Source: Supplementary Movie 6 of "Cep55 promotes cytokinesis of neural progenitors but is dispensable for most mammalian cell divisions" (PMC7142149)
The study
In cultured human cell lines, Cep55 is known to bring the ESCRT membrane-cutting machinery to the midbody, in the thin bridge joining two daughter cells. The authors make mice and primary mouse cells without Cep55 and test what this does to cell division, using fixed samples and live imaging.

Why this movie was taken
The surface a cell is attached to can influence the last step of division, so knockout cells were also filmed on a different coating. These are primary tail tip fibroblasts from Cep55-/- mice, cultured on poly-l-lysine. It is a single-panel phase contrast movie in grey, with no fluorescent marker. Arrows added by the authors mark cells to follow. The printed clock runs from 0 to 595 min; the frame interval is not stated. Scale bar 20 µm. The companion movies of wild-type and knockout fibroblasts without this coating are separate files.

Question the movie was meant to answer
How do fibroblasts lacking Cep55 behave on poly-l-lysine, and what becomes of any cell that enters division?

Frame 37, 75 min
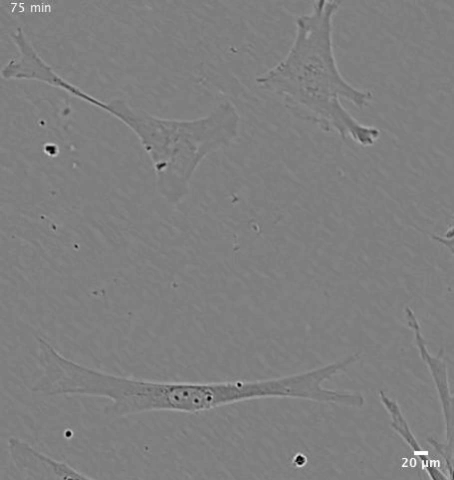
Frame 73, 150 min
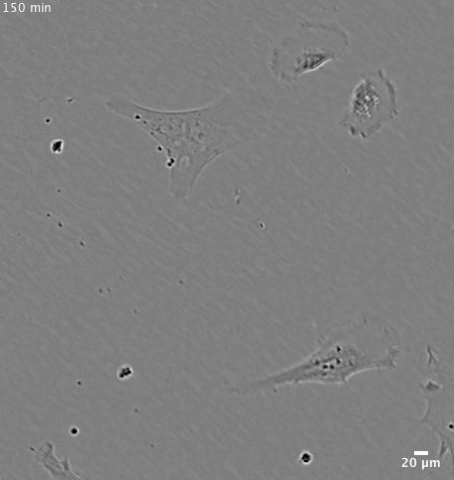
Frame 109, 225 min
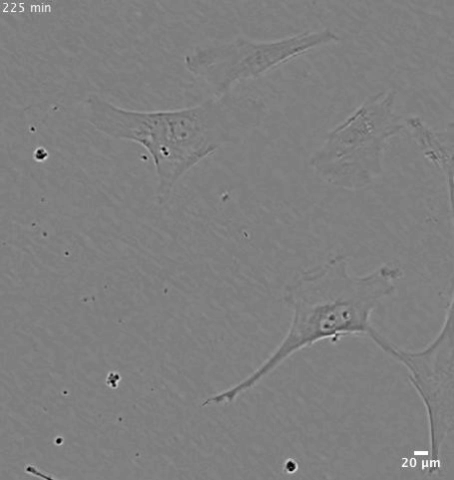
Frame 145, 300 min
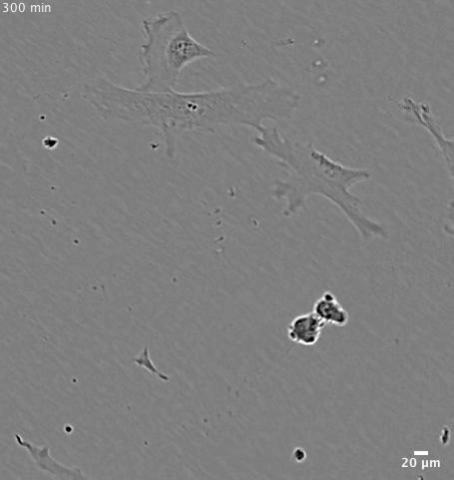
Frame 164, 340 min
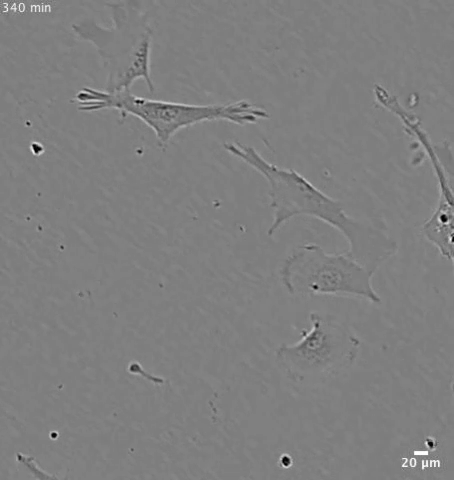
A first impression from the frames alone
A cell fragment stays compact for about 90 min, then appears to relocate by tens of micrometres and respread. Seen in frames: the fragment shed at 130-135 min is a small dark body by 145-150 min. It keeps its position relative to two debris particles until about 235 min. By 255 min it has shifted toward the side where its parent now lies. By 285 min it is star-shaped, and by about 320 min it has a head and a tail. Rough measurement against the debris gives a total shift near 50 µm between 225 and 320 min, after which it stops. The earlier notes record respreading but not this displacement. Established knowledge: enucleated fibroblast cytoplasts can spread and crawl. Inference: the fragment kept enough energy, actin and membrane to recover from tearing, repolarise and move for a limited time. The delay and the later stop are unexplained and could reflect resealing followed by depletion. A passive push or roll while it was compact is not excluded, especially between 235 and 255 min.

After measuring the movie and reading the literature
Torn-off cell fragment shifts, then respreads
One piece torn from a fibroblast stays rounded and keeps changing shape for about two hours, shifts about two of its own widths in a quarter of an hour, and only afterwards flattens, grows a tail and stops; the cause of the shift is not known and it was seen once.

What cannot be tested comes first: there is no DNA, viability, membrane or actin marker, imaging is every 5 min, and there is no matched wild-type PLL phase movie. Cause, mechanism and any role for Cep55 or PLL stay open. The full sequence was seen in 1 of 2 long-followed torn fragments in this movie, and in 0 of 5 other movies, only one of which had a fragment to follow.

A fibroblast overstretches its left process, which snaps between 130 and 135 min. The detached piece is followed image by image as it gathers towards its torn end and becomes round by 145 min, so it is not debris that lay underneath.

The movie holds 120 distinct images, with stage jumps. After registration on six particles, the body stays put from 145 to 230 min (rms step 1.7 px). Its lobes change far more than debris. Allowing rotation narrows this: median correlation 0.77, against 0.92-0.97 for debris and 0.92 for a second fragment. Turning therefore explains part of it. Blebbing is likely, not shown.

Between 235 and 250 min it shifts about 21 px, roughly two fragment widths, in three steps, then halts; the six particles stay within about 1 px. No thread to the parent was found, but the test could miss a thin one. The body flattens only at 270-275 min. From 300 to 330 min the centroid moves mostly because a tail grows. After 340 min it stays in place and becomes nearly frozen.

The first reader was right that it moved and respread. But the compact phase lasted about two hours, and the main move came before spreading, so "repolarised and moved" is not supported for that move. A passive slide, roll or recoil (about 50%) is narrowly preferred to active movement (about 35%).

The second fragment, from about 435 min, stays round with net 6 px movement over 145 min. The Movie 14 fragment stays compact; its displacement could not be measured.

The paper's text and the figures for this experiment, including Supplementary Fig. 12, report division only. Enucleated fibroblasts spreading within hours and severed anucleate fragments blebbing are known. What is left is an unusually clear time order in one unmarked fragment.

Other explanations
1. Active bleb-driven or crawling move, about 35%. For: reshaping beyond debris, three directed steps, later tail on the same side. Against: about 90 min of the same reshaping gave no net travel; abrupt halt; rotation explains part of the shape change.
2. External pull or fluid push, about 15%. For: roughly towards the parent's side. Against: parent tip about 80 px away; no thread by eye; the straight band from fragment to tip shows no consistent dark or bright line at 235-250 min, all within about 2 grey levels of background. That test had no positive control, so a thin thread is not excluded. Attached debris staying still does not exclude flow acting on a loose round body.
3. Drift or moving debris: rejected.
4. Old debris under the process: rejected.
5. Dead tumbling body: unlikely, since it spreads.
6. Cep55 loss or PLL as cause: not testable, no matched wild-type PLL phase movie, n=1.

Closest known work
Nearest opened: PMC7500557: REF52 fibroblast cytoplasts reseeded on fibronectin are fully spread after 3-5 h; it cites that the nucleus is dispensable for 1D and 2D migration. Same: fibroblast cytoplasm spreads over hours without a nucleus. Differs: drug-enucleated whole cells, not a torn process.
PMC4552846 (opened): anucleate Dictyostelium fragments bleb vigorously and, citing earlier work, do not migrate. Same: rounded, reshaping severed piece. Differs: species, minutes, no delayed spreading in passages read.
PMC12341899 (opened): enucleated Amoeba migrate; cites enucleated fibroblasts migrating in 2D. PMC6841717 not opened.
Left as new: only the time order in one spontaneous fragment (hold, shift, spread, stop). Albrecht-Buehler 1980 microplasts and keratocyte fragments are memory leads, not found in searches 30-33, and could remove even that.

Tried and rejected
Drift or moving debris. Gradual crawl over 225-320 min. Visible tether (band profile a check, nothing found but no positive control). Repeat in fragment 2 of the main movie, 450-595 min: rms step 1.5 px, net 6.2 px, no spreading. Repeat in Movie 14: first script failed, second gave poor registration; its step values (rms 13 px) are registration error, not motion; area stays 12-25 px, so no spreading. Automatic points at 320, 335 and 530 min are partial segmentations and were not interpreted.

